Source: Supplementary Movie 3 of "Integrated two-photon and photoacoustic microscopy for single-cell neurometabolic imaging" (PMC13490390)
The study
The authors combine two-photon and photoacoustic microscopy to film neuronal calcium and oxygen release from red blood cells in the cortex of awake, head-fixed GCaMP mice, through a cranial window.

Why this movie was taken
A focused 800-nm femtosecond laser is aimed at one capillary, P1, to block it, in 1-5 s exposures alternating with imaging. One mouse, one trial, about 100-300 µm deep. Top left: GCaMP fluorescence (green, FL, neuronal calcium) over photoacoustic signal (red, PA, hemoglobin). Top middle: hemoglobin oxygen saturation (sO2, blue 0 to red 100%); arrows show flow direction. Top right: line scans along vessels P1-P7 (horizontal position, vertical time, bar 50 ms), coloured by sO2. Bottom left: calcium traces of neurons N1-N40, each normalised to its maximum. Bottom right: relative change in oxygen release rate (rO2, %) per vessel; the orange dashed line probably marks the occlusion. Image scale bars 30 µm. Clock 0 to 795.2 s; playback speed changes (10X, 20X), with a brief pause.

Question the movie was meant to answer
What happens, if anything, to neuronal calcium, blood oxygenation and oxygen release around a capillary targeted for blockage?

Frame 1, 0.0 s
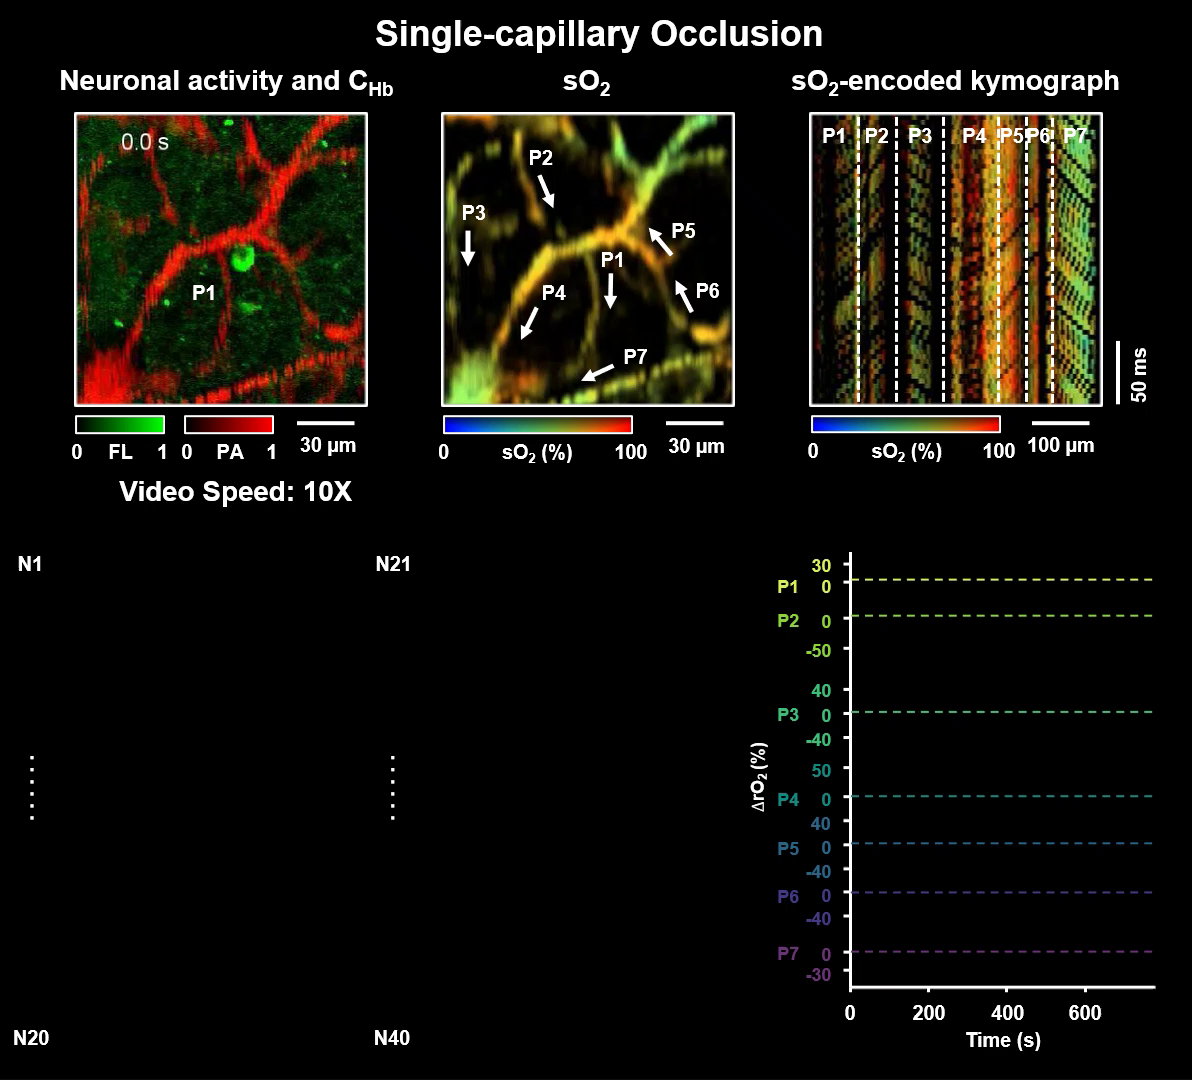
This patch of awake mouse cortex pairs neurons with the capillary bed that feeds them. Red cells give up oxygen as they squeeze through, and it diffuses over tens of micrometres to mitochondria, whose ATP largely pays for the ion pumping that follows electrical activity. Because capillaries form a mesh, blocking one should starve its own stretch of tissue and push red cells into other branches. The experiment asks whether neighbours compensate by releasing more oxygen, and whether neurons notice.

At time zero the network is perfused. P6 and P5 carry blood toward a branch point, P4 carries it away, and P1 leaves the connecting trunk as a thin side branch, so its blockage could divert flow into P4. Hemoglobin signal fills P1 along its length, and intermittent slanted streaks in its line scan show red cells passing, with plasma gaps probably between them. P7 carries denser streaks.

Hemoglobin is more saturated in P4-P6 than in P7, which has probably already unloaded more oxygen. GCaMP is dim across most of the tissue, but one cell body beside the trunk near P1 is bright with a darker centre, consistent with calcium sensor excluded from the nucleus. The calcium and oxygen-release traces are still empty, so no response can be judged yet.

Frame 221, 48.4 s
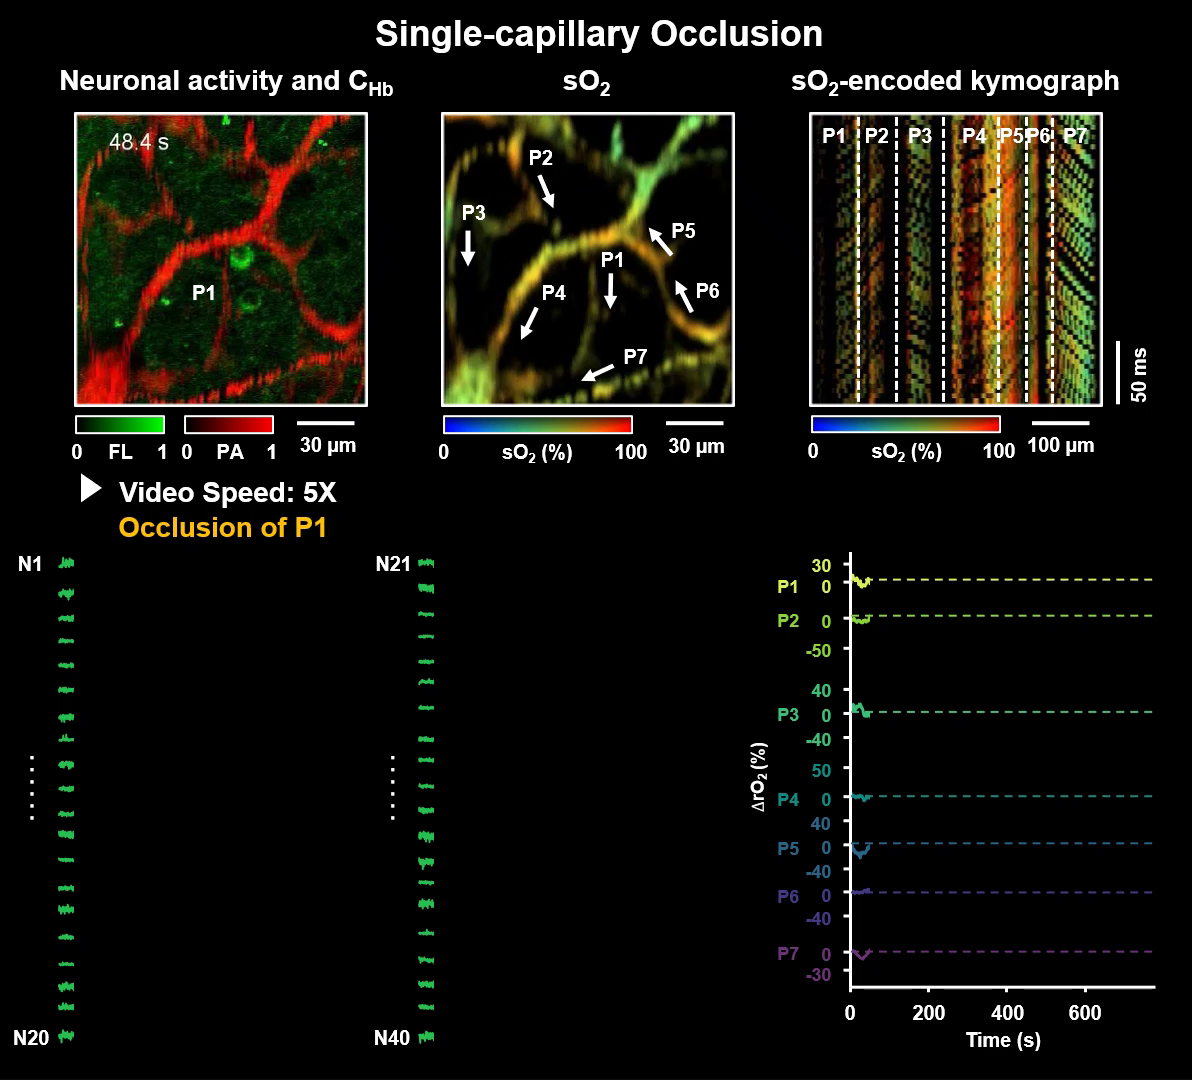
P1 is still carrying red cells as the attempt to block it begins. The laser target is marked at 45.2 s, where P1 leaves the trunk, right beside the bright neuron. Three seconds later hemoglobin still fills P1 and faint streaks still cross its line scan, so no lasting block has formed. In other work, tightly focused femtosecond pulses injure the endothelium, and platelets and clot then plug the lumen, so repeated exposures may be needed here.

The first 45 s show how much this cortex varies on its own. Oxygen release dips in P5 by roughly 20% and recovers partway, with smaller swings in P1, P3 and P7, probably from uneven red-cell spacing, shifting flow and measurement noise. Later changes must exceed these.

The bright neuron beside P1 dims within 12 s and later partly brightens, consistent with ordinary calcium activity, though small focal shifts could contribute. Because this precedes the laser, it cannot reflect lost blood supply. The 40 calcium traces show no shared surge.

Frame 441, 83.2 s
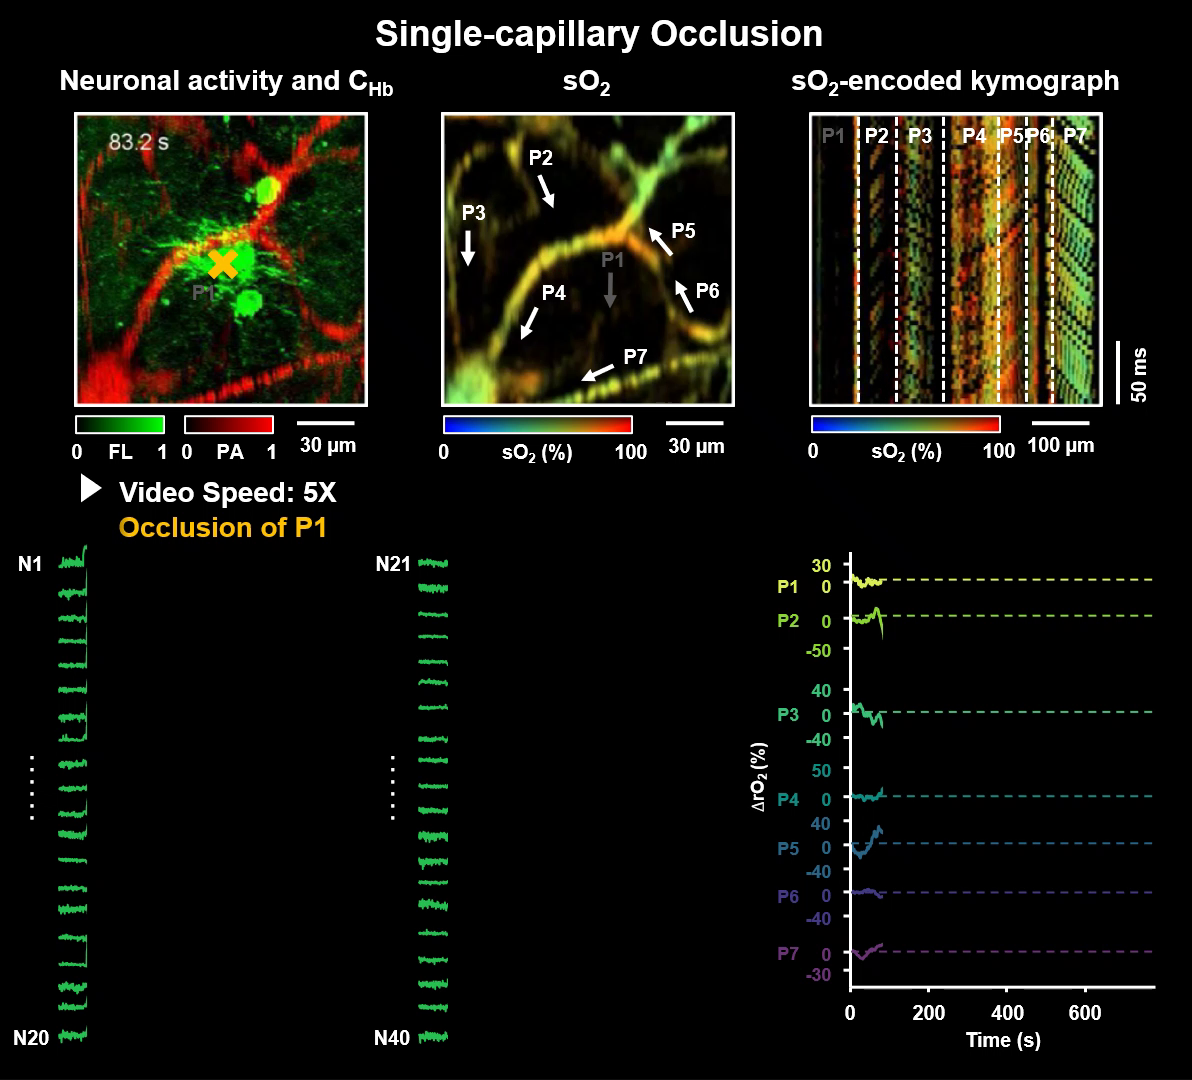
Red-cell flow through P1 stops during the sixth laser exposure. Five earlier ones, starting near 45, 52, 58, 66 and 72 s, left red cells passing. Imaging holds while the laser fires from 80.0 s, and the next image, at 83.2 s, shows hemoglobin gone along most of the branch and its line scan empty, while P4 to P7 keep flowing. Delivery fails abruptly, probably because injured endothelium and a platelet plug close the lumen; the plug itself is unlabelled. P2's segment nearest the trunk loses its hemoglobin in the same image, so its supply falters with P1's.

The neuron at P1's origin responds before flow stops. By 71 s, about 4 s after the fourth exposure, GCaMP fills its whole cell body, including the formerly dark centre, and a process lights up. The wider burst arrives with the block: at 83.2 s two more cell bodies and fine processes radiating from the target are bright, and many N1-N20 traces jump while N21-N40 stay flat. The early neuron and the short range favour direct laser injury, with calcium entering damaged membranes and perhaps released glutamate or ATP recruiting neighbours, over oxygen starvation.

Oxygen release rises in P5 (to nearly +30%) and slightly in P4 and P7, but falls in P2 and P3. P5's climb began before the block, so compensation is unproven. Saturation in P4-P6 changes little.

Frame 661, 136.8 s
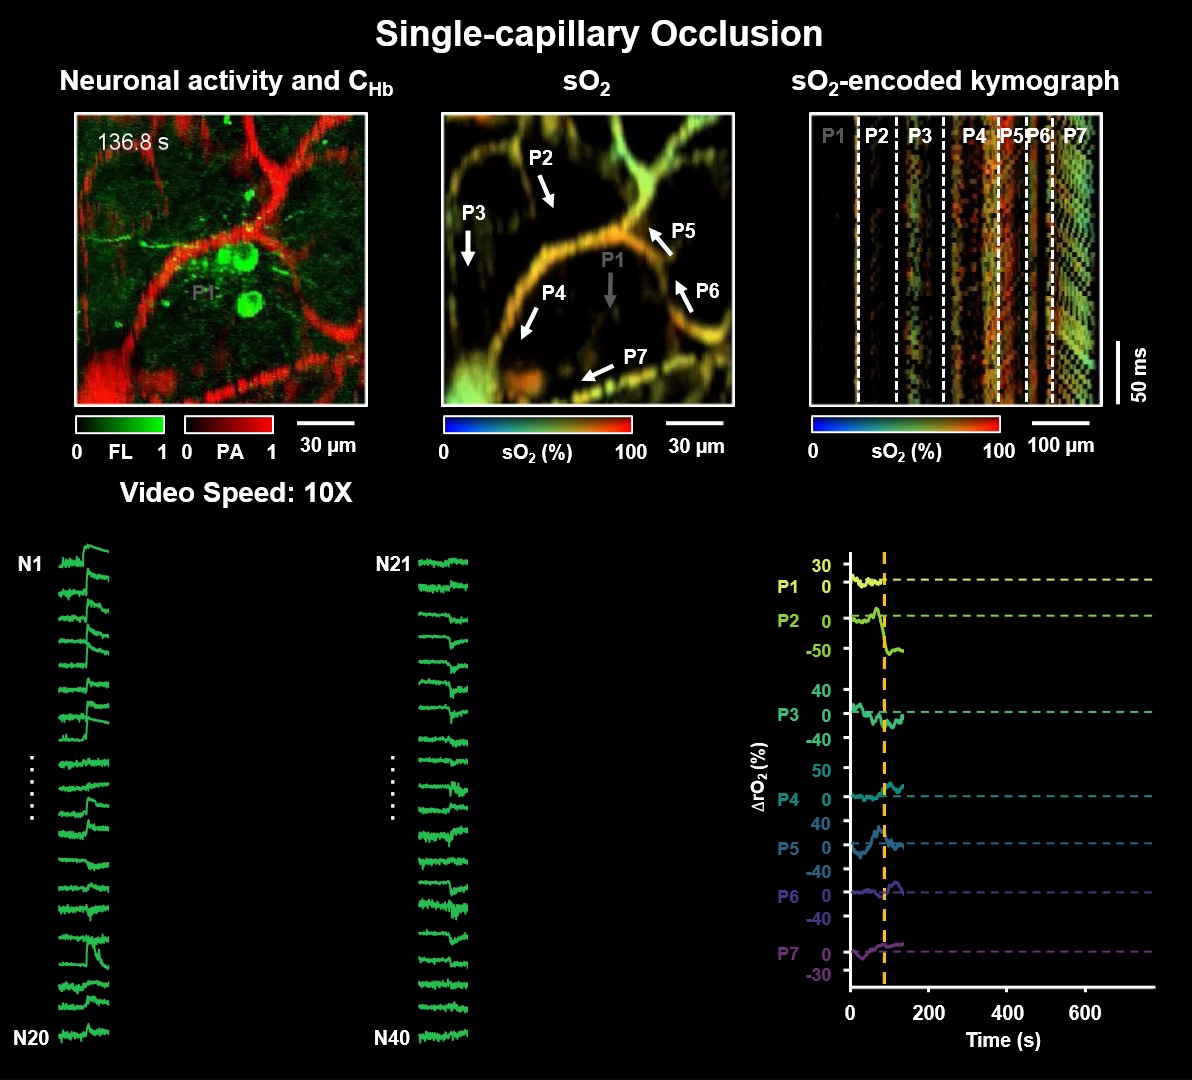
With P1 still blocked, neighbouring capillaries diverge. P2 falls to roughly -55% and stays there; its red-cell streaks thin out and its segment nearest the trunk remains nearly empty of hemoglobin, so reduced red-cell supply probably limits its release. Redistributed flow, a shared path with P1 or constriction near the injury could be why. P4 rises about 20% with little change in its saturation, consistent with diverted flow bringing in more red cells; only the stretch of trunk beside P1's origin becomes a few points more saturated. P6 rises only briefly, and P5 returns to baseline, so its earlier climb was not lasting compensation.

The calcium burst contracts toward the target. About half of the bright process area is gone by 100 s and three quarters by 137 s, and the neuron beside the trunk beyond the branch point dims by 117-125 s, suggesting recovered calcium clearance. Two cell bodies near P1 stay bright, with darker centres emerging, while one long process looks beaded, possibly from injury.

Several N21-N40 traces, previously flat, drop together between about 87 and 93 s, 4-10 s after flow stopped, while a few rise. A spreading reduction in activity is possible, but motion or background subtraction could also produce such synchrony.

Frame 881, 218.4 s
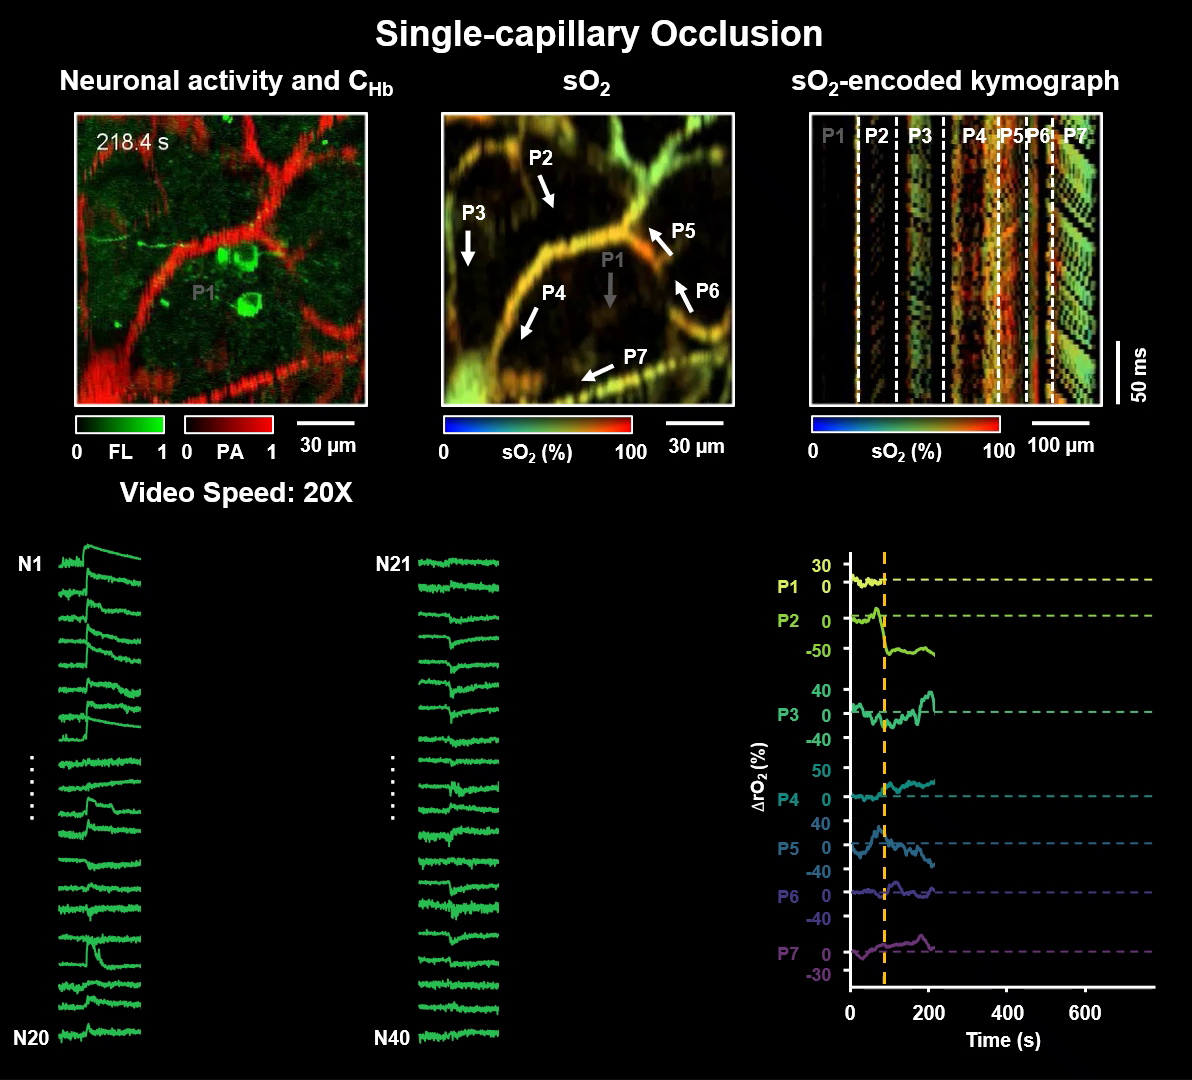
P1 stays blocked, with no red-cell streaks returning, while the injured neurons slowly bring their calcium down. The two cell bodies beside P1 dim and now show clear dark nuclei, and the large N1-N20 responses decay over more than 100 s. Pumps are probably clearing a heavy calcium load, so these cells seem to have survived so far. Several N21-N40 traces that dropped near 90 s drift back up, which suggests a reversible drop in activity and makes a fixed focal shift less likely.

The other capillaries do not compensate uniformly. P4 holds near +25% and P2 stays near -55%. P3 climbs to about +35% near 200 s, then drops back sharply; P7 peaks near +25% and also subsides, so neither gain lasts. P5 falls to about -35% while its blood remains highly saturated. Slow transit would normally lower saturation, so its red cells may be unloading less oxygen, perhaps because the tissue draws less.

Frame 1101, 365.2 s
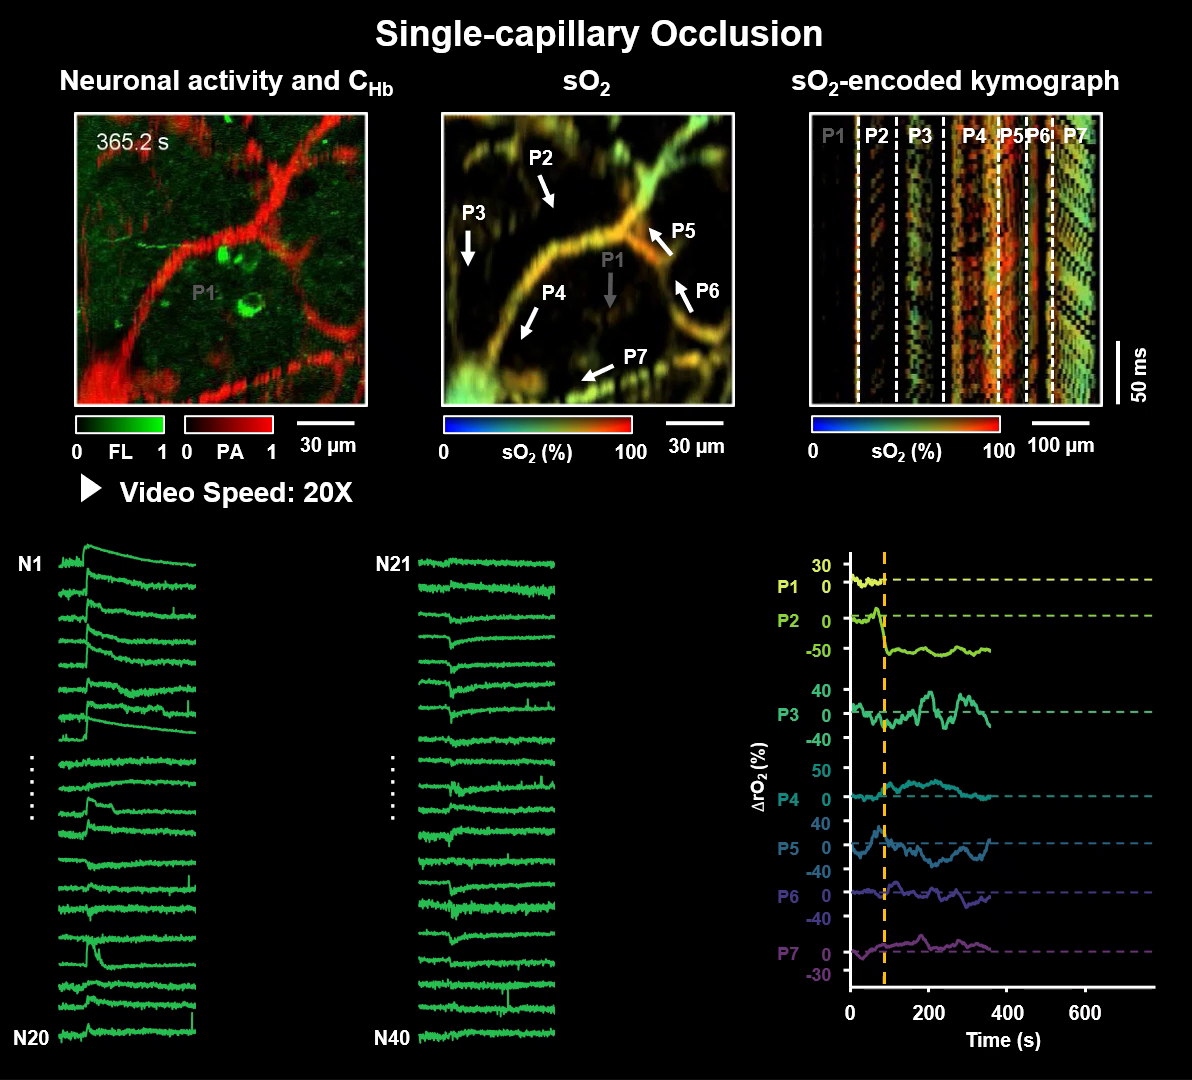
The network settles into a changed state, with P1 still closed and its neighbours' early gains mostly gone. P4's oxygen release slides from about +25% to baseline by roughly 300 s, so the extra delivery was temporary. P5 recovers unevenly, from about -35% to -10%, back to -20% near 320 s and then slightly above baseline, while its blood stays highly saturated, so any fall in local oxygen draw was reversible. P3 swings between about +30% and -20%, probably from unsteady red-cell supply. P6 dips to about -25% and recovers, and P7 drifts toward baseline. Only P2 stays down, between about -50% and -60%, with sparse streaks.

The neurons beside P1 keep losing calcium signal: their bodies dim to partial rings and bright patches, and the largest traces approach their starting levels. This continues without P1's flow, which further weakens oxygen starvation as the cause of the burst. Brief upward spikes appear in several traces, and a patch beside the upper trunk flashes alone at 234 s while the vessels around it stay still. Such isolated flashes probably mark single cells firing rather than tissue movement.

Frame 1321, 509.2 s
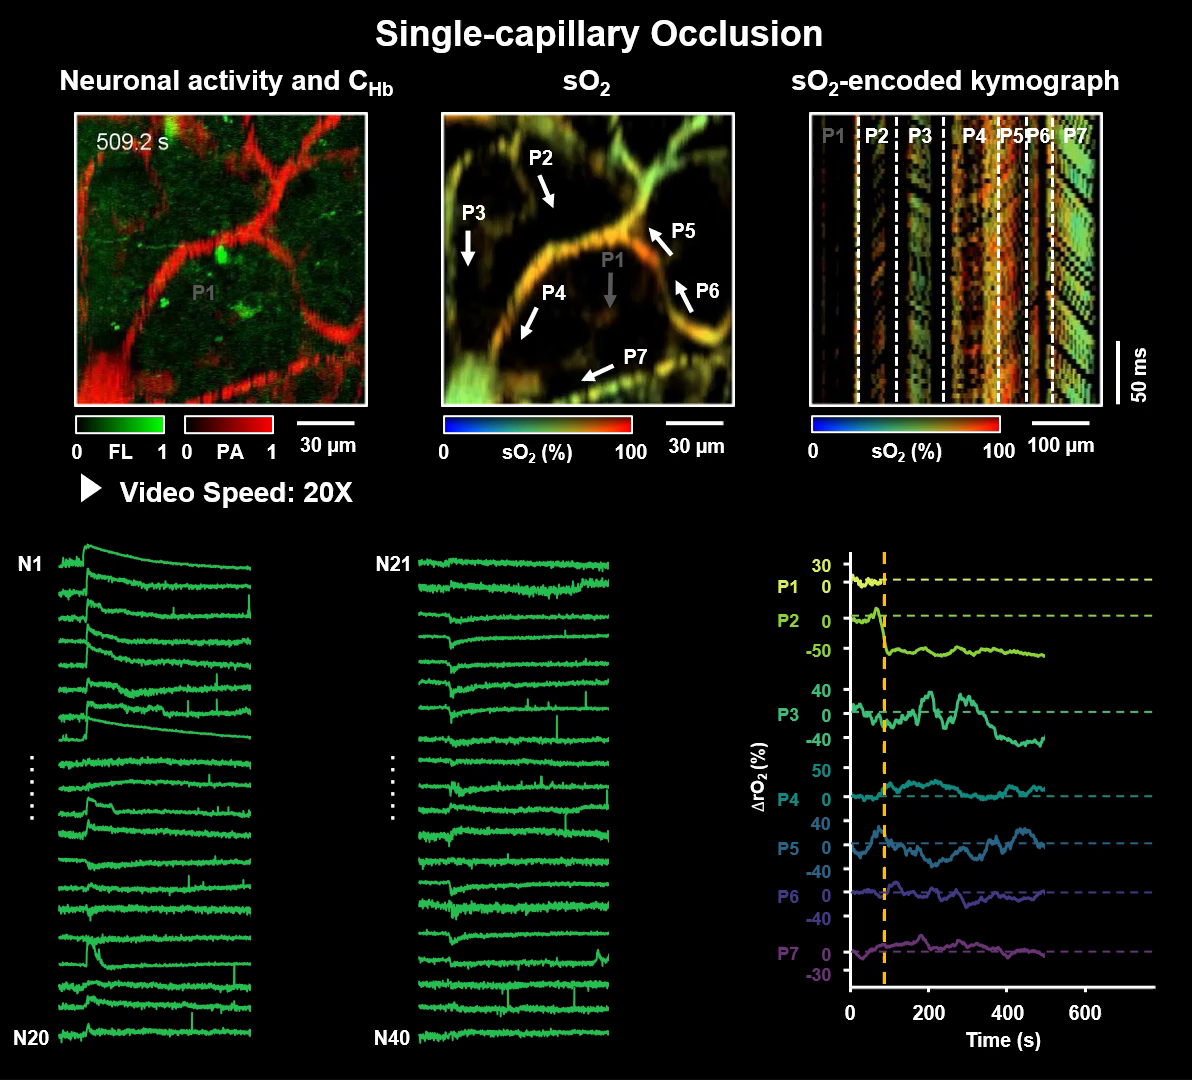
The capillaries have not settled as the last note suggested: with P1 still closed, P3 now joins P2 in low oxygen release. P3 falls to about -50% by roughly 440 s and stays near there for about a minute, while P2 drifts slightly lower to about -60%. Red-cell streaks still cross P3, so it is not blocked; slower flow, fewer cells or weaker unloading could each explain the loss. Its long delay makes a direct effect of P1's closure uncertain. P5 rises to nearly +25% near 450 s and then returns to baseline, no more than its pre-block swing, while P4 regains about +15%, partly renewing its extra release.

The neurons beside P1 fade gradually. The nearer cell body is now well below its usual brightness before the laser, and the farther one thins from a ring to patches with no sudden step, while the surrounding tissue keeps its brightness. Calcium clearance alone would return them to their starting level, so lost sensor or cell damage may contribute. A compact bright body at P1's origin, absent before the final exposure, stays intense, possibly uncleared calcium or laser damage.

Other cells flash briefly, one beyond the branch point at 495 s and one between the injured neurons at 503 s, without coordinated firing. By 509 s a body at the field edge beyond P2 has brightened.

